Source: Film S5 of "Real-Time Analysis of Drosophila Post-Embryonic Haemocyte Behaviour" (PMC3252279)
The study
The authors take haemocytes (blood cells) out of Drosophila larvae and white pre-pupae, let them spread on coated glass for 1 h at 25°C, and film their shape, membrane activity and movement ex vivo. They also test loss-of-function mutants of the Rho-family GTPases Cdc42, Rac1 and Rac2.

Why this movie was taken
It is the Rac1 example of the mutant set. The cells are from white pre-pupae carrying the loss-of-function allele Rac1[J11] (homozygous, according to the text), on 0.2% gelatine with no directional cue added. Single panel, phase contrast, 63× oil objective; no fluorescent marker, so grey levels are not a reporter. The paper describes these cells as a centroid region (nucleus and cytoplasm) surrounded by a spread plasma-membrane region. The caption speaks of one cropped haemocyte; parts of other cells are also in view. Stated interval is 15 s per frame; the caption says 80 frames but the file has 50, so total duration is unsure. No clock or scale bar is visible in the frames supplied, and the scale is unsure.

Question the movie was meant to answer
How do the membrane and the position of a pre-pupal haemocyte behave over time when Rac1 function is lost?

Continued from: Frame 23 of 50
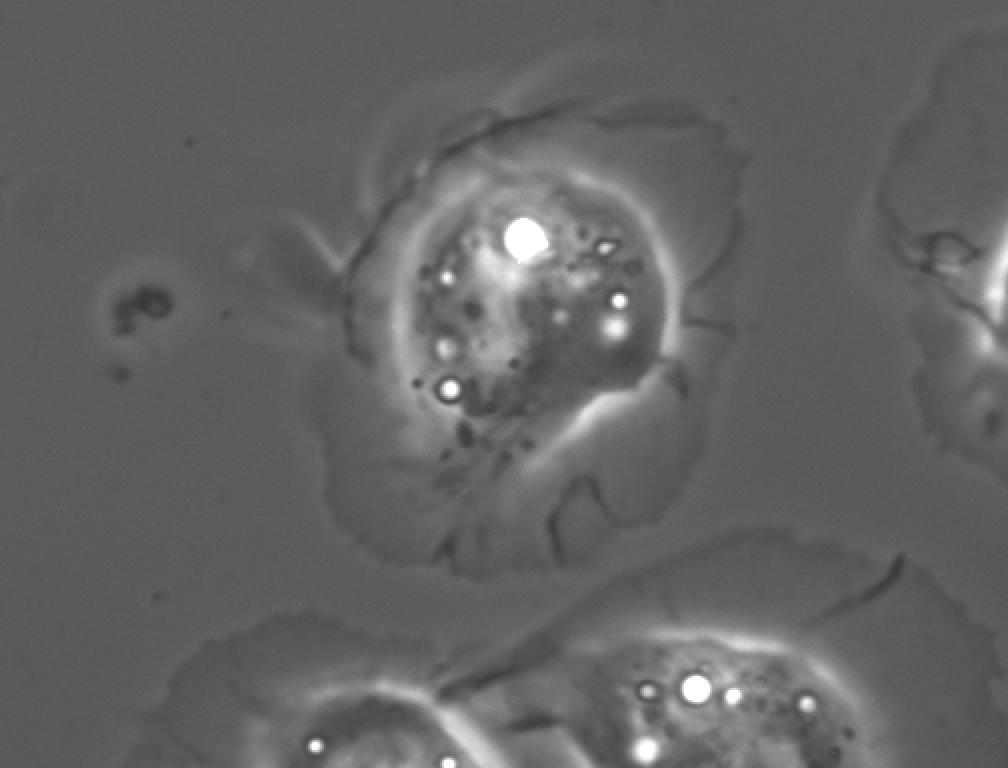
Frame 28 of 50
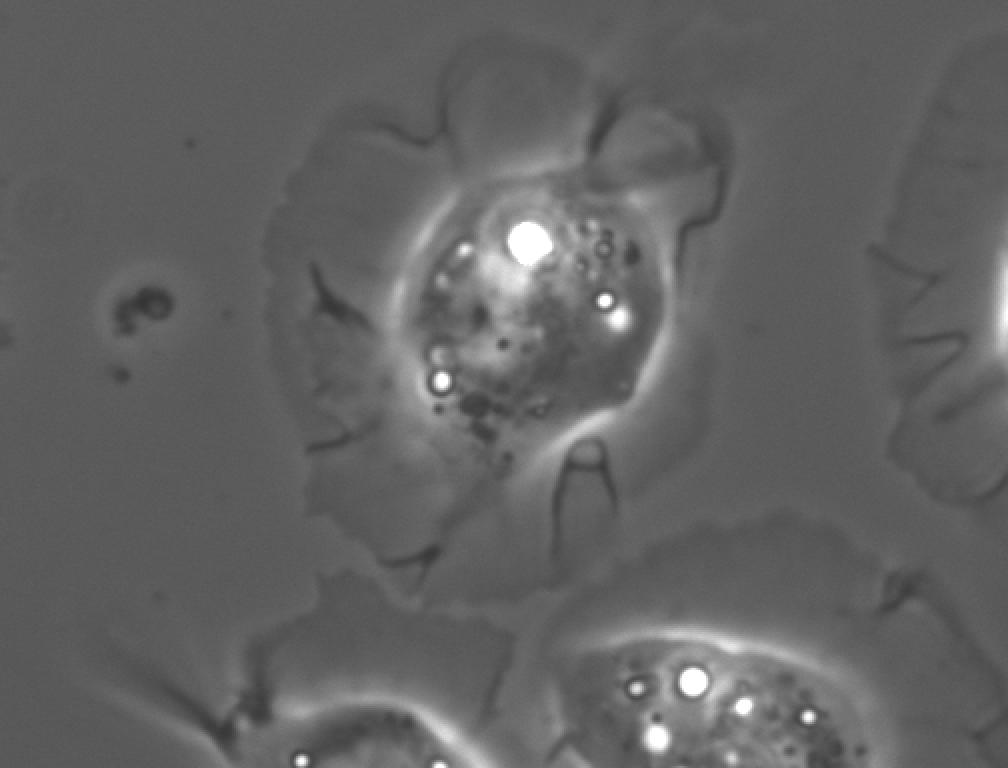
Without Rac1, the cell rebuilds the side it has just lost. The arc-shaped ridge presses into the centroid, which briefly straightens along that side and then rounds out, suggesting transient tension. A new sheet emerges within about one frame interval, then its away-facing rim advances steadily to nearly half the centroid's width and spreads over the upper pole in lobes. The quick start could include release of stored membrane; the sustained advance points to actin assembly.

Where the new sheet meets the older lower lamella, a rim notch becomes an internal fold as the edge advances past it, strengthening the case for folds at seams between sectors.

Toward the right-hand neighbour, the upper lobe crumples into a small curled flap. At the lower pole, the looped fold draws to the centroid and forms a small ring, possibly an early macropinocytic cup, though uptake is not shown. Inclusions shift little: still no travel.

The two lower neighbours separate as their connecting strand disappears.

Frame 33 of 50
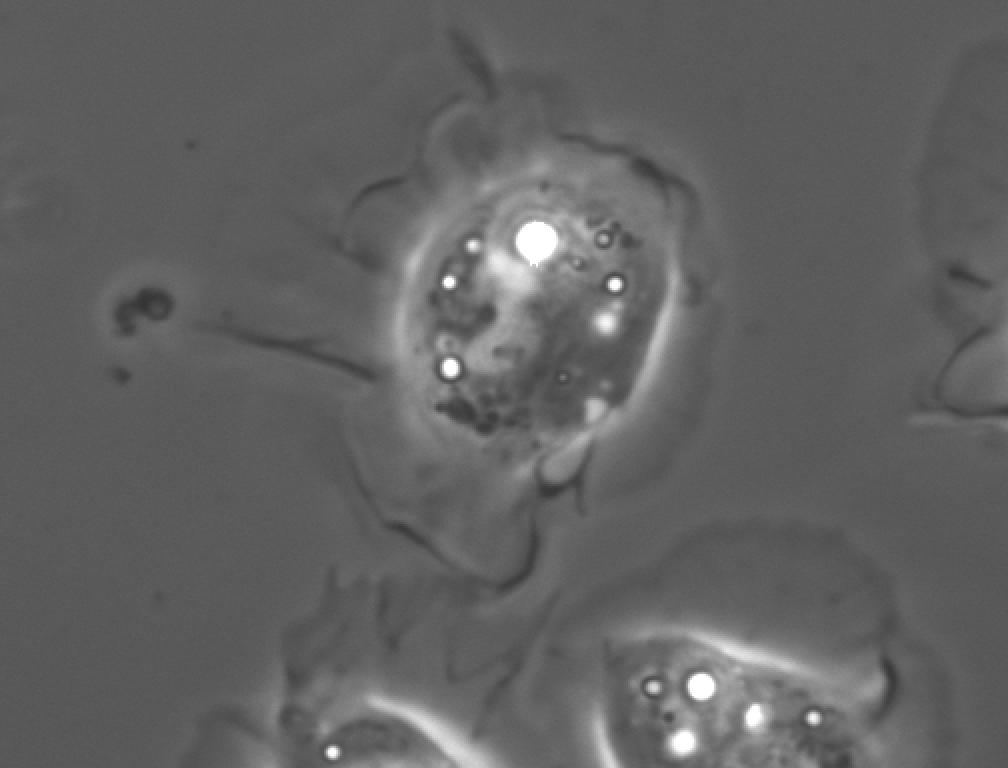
The mutant cell gathers its upper pole into folds while membrane elsewhere is lost or rebuilt. The upper lobes first buckle inward; within one frame interval, their folds link with the crumpled flap into a taut ridge, which later collapses toward the centroid. Contractile tension along the folded edge would explain its straightness. Fresh lobes then appear outside it, so protrusion again restarts.

On the away-facing side, a radial line starts as a short crease inside the sheet and lengthens outward over about three frame intervals, ending less than a tenth of the centroid's width beyond the earlier rim. Such growth fits a fold in a thin sheet that is still advancing, rather than a retraction fibre left by collapse.

The lower-left neighbour's sheet reaches this cell's lower lamella and appears to touch or overlap it for several frames. Both then pull back: this cell's edge thickens into a curled fold and the neighbour's sheet creases. Contact may trigger the withdrawal, as in their first separation, but both cells also fold without contact.

The small ring becomes a bright elongated pocket, and a separate bright spot then lies just inside the centroid, strengthening the case for macropinocytosis without proving uptake. Inclusions shift slightly toward the upper-right side: remodelling still outweighs travel. The right-hand neighbour's rim retreats as its folds merge.

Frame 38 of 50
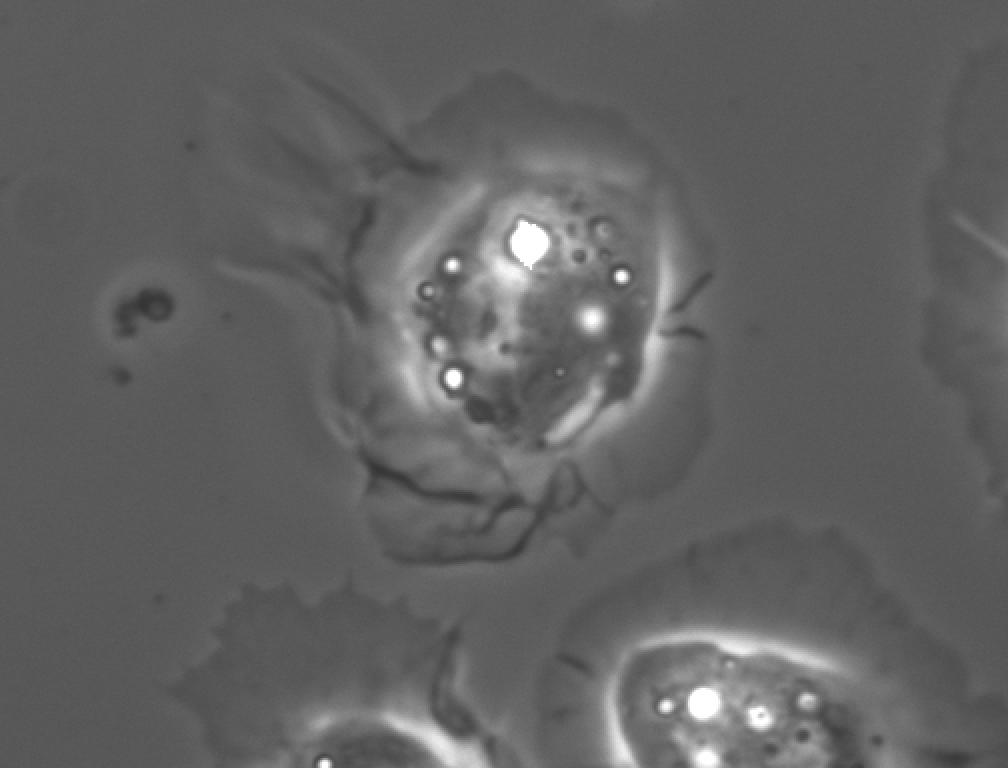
The mutant cell again exchanges a failed sector for a new one. Within two frame intervals, the upper and away-facing folds join into a ridge and compact against the centroid. The long radial line shortens into this ridge, which favours a fold in a sheet over a retraction fibre. A second straight strand is left standing at the upper, away-facing corner, then blurs; it and the streaks beside it are probably membrane lifted off the glass.

As the ridge tightens, a scalloped lamella emerges over the upper pole and advances through successive frames to about a third of the centroid's width, so actin assembly restarts beside the collapse. Below, a smooth sheet likewise spreads past gathered folds. Two short folds appear facing the right-hand neighbour and persist, at a seam between lobes.

The bright pocket narrows, loses its link to the rim folds and moves inside the centroid border. This is the strongest sign yet of macropinocytosis in this cell, although a closed vesicle is not resolved. Inclusions shift slightly in differing directions rather than together: still no sustained travel. The neighbours spread broad sheets too.

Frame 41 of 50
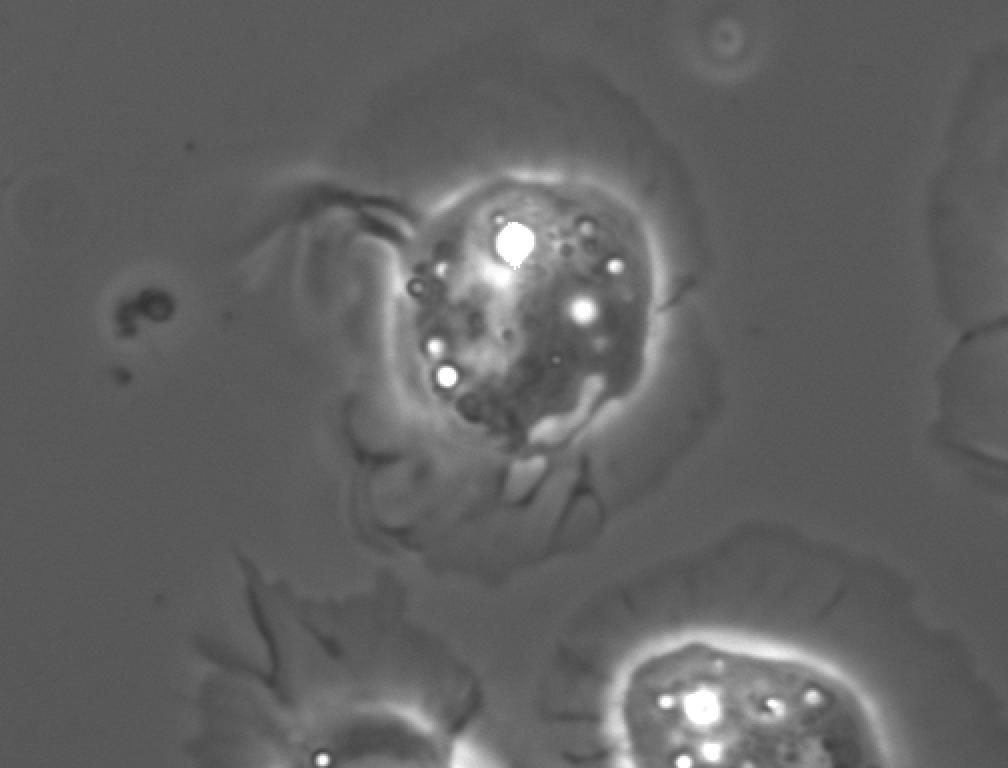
The Rac1-mutant cell finishes gathering its collapsed side while its upper sheet keeps spreading. Within one frame interval, separate folds join into a continuous cable-like arc from the upper, away-facing side to the lower pole. The arc then closes on the centroid and merges into its border, leaving a rounder body with a sharper halo. Contraction along linked folds would explain this drawing-in, probably by myosin. At the arc's upper end, lifted membrane bundles into a tuft still hinged to the cell.

The upper lamella advances by roughly a seventh of the centroid's width and broadens sideways, so actin assembly continues beside the collapse. Inclusions shift together slightly toward the away-facing side, too little to count as travel.

The pocket lengthens and bends instead of rounding, and another bright patch opens between folds outside the centroid. This weakens my macropinocytosis reading: both may be fluid-filled clefts under folded membrane.

The lower-left neighbour's sheet creases and retracts unevenly, leaving pointed remnants, while the lower-right neighbour stays broadly spread as short radial folds multiply.

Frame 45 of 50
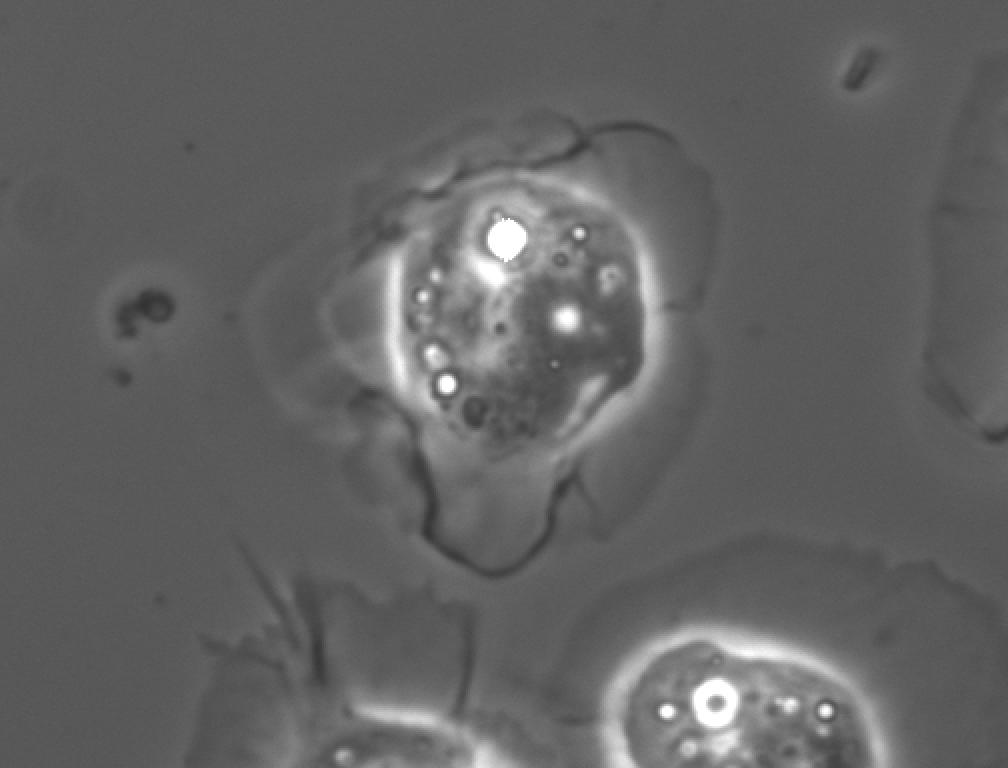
The mutant cell now loses the upper sheet that was still growing in my last note, so that front was transient too. The rim first curls, then draws in frame by frame as a scalloped ridge, reaching the centroid on the away-facing side while a lobe toward the right-hand neighbour stays spread. The lifted tuft compacts beside it, and faint membrane outside may be fresh lamella or a raised veil.

At the lower pole, scattered folds link into one dark edge that narrows the sheet to a tongue. Its flanks pull inward while its tip holds, as expected if line tension, probably myosin-driven, works against remaining adhesion there.

The outer bright patch rounds up, meets the pocket, then disappears as the pocket narrows. Draining clefts explain this well, though macropinocytosis remains possible. Inclusions shift slightly and unevenly: no clear travel.

The lower-right neighbour's radial folds largely clear without collapse, so folding does not always precede retraction.

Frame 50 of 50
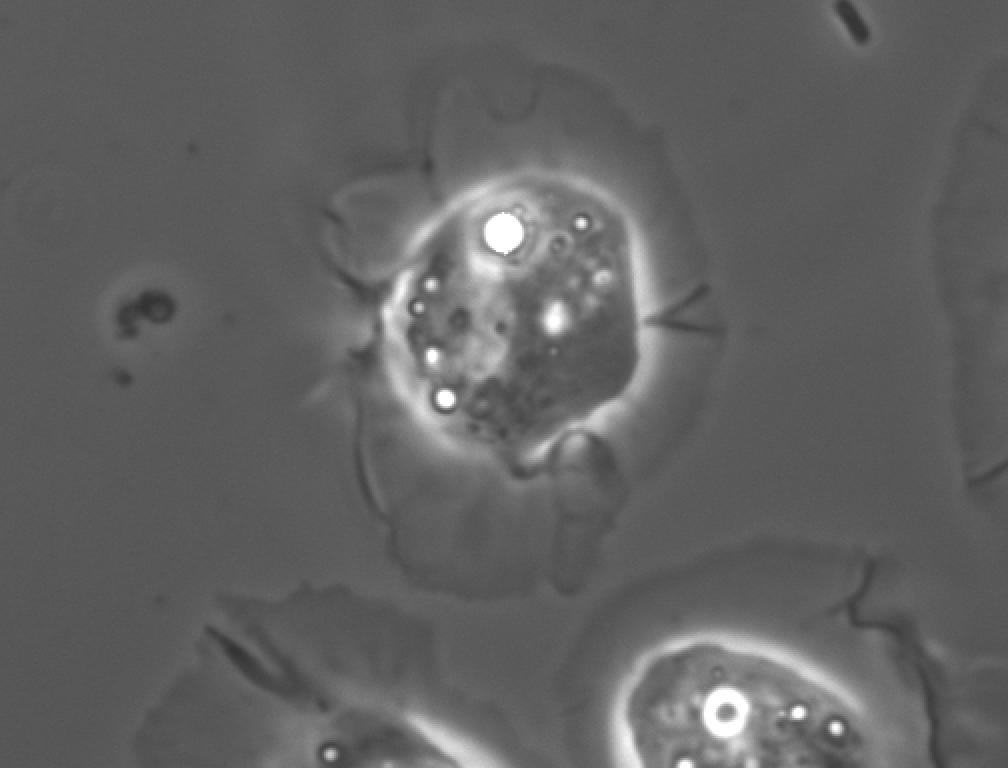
Without Rac1, the cell rebuilds at both poles while its older edges are still collapsing. The faint membrane beyond the upper ridge was fresh lamella: it advances in successive frames by about a fifth of the centroid's width as the old folds clear, and by the end its away-facing flank is already creasing. At the lower pole, the tongue's tip finally yields and draws to the centroid, becoming a small domed loop, while a scalloped sheet spreads past it. Actin assembly, probably through Rac2 or Mtl, can thus renew a front before contraction has cleared the last one.

On the away-facing side, the faint outline instead proves to be a veil that curls and compacts into a tuft.

The bright pocket shrinks and vanishes within about three frame intervals, leaving no lasting vesicle, which favours a draining cleft over macropinocytosis.

Inclusions shift little in this interval, but over the movie one has moved more than a quarter of the centroid's width, while the centroid's outline ends less than a tenth of its width from its start. The cytoplasm stirs without carrying the cell. A wild-type non-polarised cell filmed in the same study also spreads, folds and collapses its lamella while staying nearly in place, so neither trait can be attributed to Rac1 loss.

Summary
A haemocyte pushes thin lamella outward, probably by Rac2- or Mtl-driven branched actin here, while adhesion holds it and contraction pulls it back. Times assume 15 s per frame. From 0 to 1 min the Rac1-mutant cell spreads away from its neighbours. That sector folds from about 1.25 min, and by 2 min the cell and its lower-left neighbour have drawn apart. The away-facing folds link into one ridge by 2.5 min; the sheet re-forms by 3 min and grows until 4.5 min. It folds into a ridge by 5.5 min, regrows until about 8 min, and collapses again by about 10 min. Around 7–8 min the lower-left neighbour touches the cell again and both pull back. Spreading continues in other sectors, and both poles are rebuilding at 12.25 min. Folds link into ridges that close on the centroid, probably under myosin tension. Protrusion and collapse thus move between sectors without a lasting front, and the centroid ends less than a tenth of its width from its start.

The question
The movie answers partly. With Rac1 function lost, this cell's membrane remains highly active: it protrudes (frames 3, 13–19, 24–33, 38, 46–50), folds and retracts (frames 6–11, 20–23, 31–36, 39–45), often doing both at once in different sectors. The cell hardly changes position, although one inclusion travels more than a quarter of the centroid's width inside it. Rac1 is therefore not indispensable for lamellar protrusion, assuming the allele removes its function. The study's wild-type non-polarised cell (Film S1) also builds and collapses folded sheets and ends about a tenth of its width away, so neither the collapses nor the poor travel is specific to Rac1 loss. The Rac2-mutant cell (Film S6) keeps a narrower skirt, which is compatible with Rac2 supporting lamella here. These are single cells, however, with no protein marker, so subtler effects of Rac1 on speed, adhesion or polarity cannot be judged.

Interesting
The away-facing lamella collapses around 2.5, 5.5 and 9–10 min, and the upper pole around 2.75, 5.5, 8 and 10.5 min. The wild-type cell also collapses repeatedly. In a published model, transient lamellipodia arise from excitable actin branching that then shuts down (PMC3914813); an adhesion–contraction cycle is another possibility. Confidence is low for a true rhythm, with so few events. Longer kymographs of mutant and control cells with actin and myosin reporters, plus Rho-kinase inhibition, would test it.

Folds form at notches between advancing lobes (frames 15, 28), then either join collapsing ridges or clear without retraction (lower-right neighbour, frame 45). Seams may be weakly attached places where tension concentrates. I am fairly sure of the folding, less so of its cause. Membrane and adhesion markers, with interference reflection imaging, would show whether detachment comes first.

A phase-bright pocket forms beside the centroid (frame 33), moves inside its border (frame 38), bends (frame 41) and vanishes by frame 50. It is probably a draining cleft under folded membrane. The lower-right neighbour gives a better candidate for macropinocytosis: a looped fold rounds up (frames 5–7), moves inside and persists as a round body (frames 9–12). Fluorescent dextran in the medium with a membrane marker would separate trapped from internalised fluid.

